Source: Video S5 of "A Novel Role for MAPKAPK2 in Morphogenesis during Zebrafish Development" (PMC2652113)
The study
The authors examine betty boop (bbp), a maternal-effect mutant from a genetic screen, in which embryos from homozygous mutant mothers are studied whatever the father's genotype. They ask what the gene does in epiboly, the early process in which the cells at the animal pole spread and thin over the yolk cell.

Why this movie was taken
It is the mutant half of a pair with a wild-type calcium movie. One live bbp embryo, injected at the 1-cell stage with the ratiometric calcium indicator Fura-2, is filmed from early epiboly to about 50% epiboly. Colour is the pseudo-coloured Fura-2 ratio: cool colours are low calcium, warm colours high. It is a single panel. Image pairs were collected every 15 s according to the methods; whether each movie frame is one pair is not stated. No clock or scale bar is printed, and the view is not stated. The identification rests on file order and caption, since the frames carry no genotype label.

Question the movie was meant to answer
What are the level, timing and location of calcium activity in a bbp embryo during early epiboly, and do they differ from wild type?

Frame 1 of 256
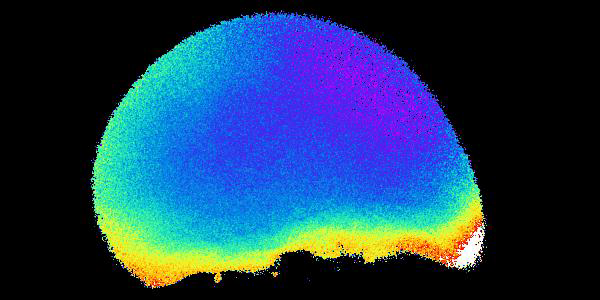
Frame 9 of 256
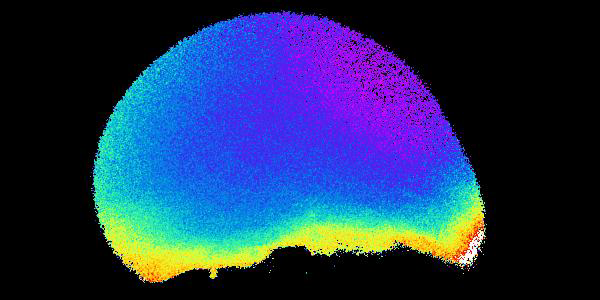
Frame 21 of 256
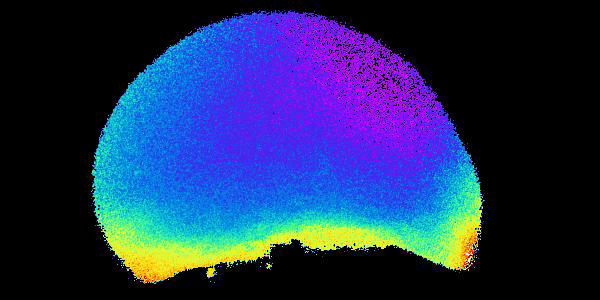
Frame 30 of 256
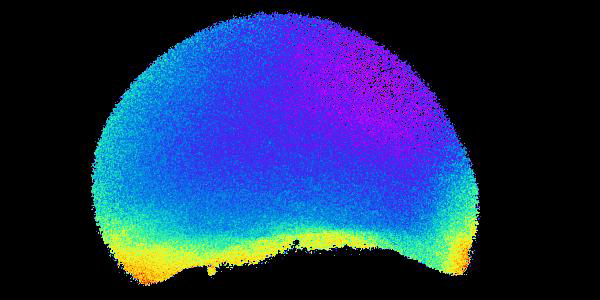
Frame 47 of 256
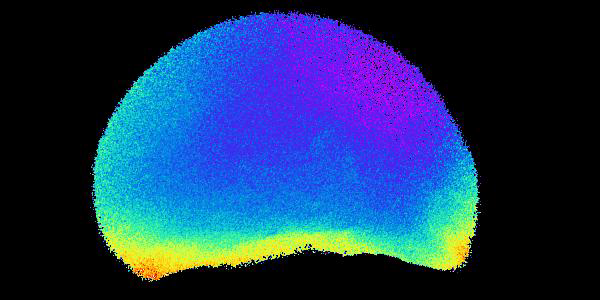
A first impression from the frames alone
Standing, uneven marginal calcium elevation in the bbp embryo, with slow sector dynamics and cap transients absent from the paired wild type. Seen: the ratio is highest along the margin in every sampled frame. One sector is off scale early (1 to about 22) and again at 87 to about 174, while most of the cap stays near the low end. From the notes: the paired wild-type movie shows no warm sector, no marginal burst and no cell-sized transients. Established: calcium can activate myosin through myosin light-chain kinase, and the margin and YSL are where epibolic contractile force is made. Inference: maternal bbp product may normally restrain calcium release or entry at the margin. Limits: one embryo per genotype, no calibration bar, different orientations and possible edge bias.

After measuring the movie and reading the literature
Mutant fish embryo's hot calcium rim, already reported
In one mutant zebrafish embryo the calcium dye ratio is highest along the lower rim of the cell cap, with one very hot corner and brief cell-sized flashes above it; the original paper already reports this, the flashes are the secure difference from the one normal embryo filmed, and the rim comparison depends on how the colours were scaled.

The lower rim of the cell cap is where pulling force for epiboly is made, so does an embryo whose mother lacks bbp carry abnormal calcium there?

First, what cannot be tested: these are colour pictures without raw channels, calibration or a second mutant embryo, so whether the rim colour is truly calcium, and whether calcium causes contraction, stays open.

What is seen in this one embryo is clear. The hottest 1% of pixels lies in the lower zone in 256 of 256 frames, and the right corner is off scale in frames 1-17 (one-frame gap) and 96-170. Cell-sized patches flash in the cap: 88 positive events against 6 negative ones at 7 units, although 181 against 146 at 5 units, where noise dominates.

The flashes are the secure difference from wild type. At a threshold scaled to each movie's noise, the mutant has 55 events and the wild type one, lasting a single frame. Implanted flashes of amplitude 5 were found in wild type 39 times in 40, against 12-15 needed in the mutant movie, so even a three-fold compressed colour scale would not have hidden them.

The rim difference is weaker than first described. Wild type also has a standing gradient with one warmer tip, and its non-marginal limb is as raised as its mid margin. In hue the mutant contrast is about three to four times larger, but in noise units the two movies are alike (91 against 76-118). Figure 4C is frame 161 of this movie in warmer colours, and wild type shows whole-frame steps. Rim colour across movies therefore cannot carry the claim alone; the authors' seven mutants and the rescue by RNA in the yolk syncytial layer carry it.

The hot corner's slow timing has no settled cause. Its correlation with outline width disappears on detrending and changes sign between segments, so I withdraw it as support for either tilt or contraction.

The source paper reports the finding: ectopic release, raised and sustained margin calcium, and a proposed MAPKAPK2 target restraining constriction. That is essentially the first reader's inference. Nrz loss gives a parallel case of yolk calcium release with early margin contraction, and such flashes occur in normal earlier embryos.

What remains is a caveat. The caption says release climbs to bursting; here flashes peak mid-movie at 20 per 32 frames and fall to 7, the rim weakens, no burst is seen, and a cut lies at 191/192. That is one embryo, and not a new finding.

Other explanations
1. Edge/path-length/background bias makes the standing rim: about 45% as main contributor, some contribution nearly certain. For: wild-type limb as high as mid margin; ratio falls with depth from the edge in both movies. Against: in bbp the rim (about 225) far exceeds its own other edges (left limb about 100-110, right about 30-35); but yolk lies next to the rim only.

2. Display range or dye loading makes the genotype difference in the rim: about 35%. For: noise-scaled contrast is similar (91 against 76-118); Fig. 4C/frame 161 colour change; S4 steps; Methods allow Fura-2 dextran or Bis-Fura2. Against: noise also depends on dye brightness. For the flashes under 5%: noise-scaled test passed.

3. Hot-corner timing is tilt or shape change: about 35%, cannot be settled. Raw r = -0.71 with outline width over frames 25-191 came mostly from slow trend: detrended -0.11, 10-frame differences -0.13. Within segments the sign flips: detrended +0.77 (3-95), -0.86 (96-191), +0.10 (192-256). So no consistent width relation; this goes against both a simple geometric and a simple contraction account.

4. Flashes are debris or noise: about 4%. For: 181/146 at the lowest threshold, and rim blebs do give false events in the first detector. Against: compact multi-frame blobs, asymmetry at 7 and 10 units.

5. Flashes are normal blastula transients persisting because of stage differences: about 20%. For: such transients occur in normal earlier blastulae. Against: authors call the embryos age-matched.

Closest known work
PMC2652113 (opened, source): nearest; the same movie, margin excess, flashes and proposed calcium-contraction link. Left as new: only the time course in this one embryo (two off-scale corner bouts, flash rate peaking mid-movie, rim weakening late).
PMC4632309 (opened, review): loss of Nrz releases calcium massively in the yolk syncytial layer via IP3R1 and contracts the margin ring early; same logic, different gene, no bbp.
PMC3467228 (opened): aperiodic transients in superficial blastomeres of normal embryos at the 32-1K cell stages; same kind of flash, earlier stage.

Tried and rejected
First flash detector with 14 px edge exclusion: 207 positive and 90 negative blobs at threshold 10, strongest ones being rim particles; replaced by 40 px exclusion. One script failed on a dimension error. Threshold 5: 181/146, not used as evidence. Width correlation of the hot corner (r = -0.71), which I had cited as suggestive, did not survive detrending and is withdrawn. Noise-scaled rim comparison came out against a secure rim excess. Blindness of the wild-type movie tested and rejected by implants. Late fall in flash count is not due to a shrinking search area. Searches returned no second bbp calcium study.

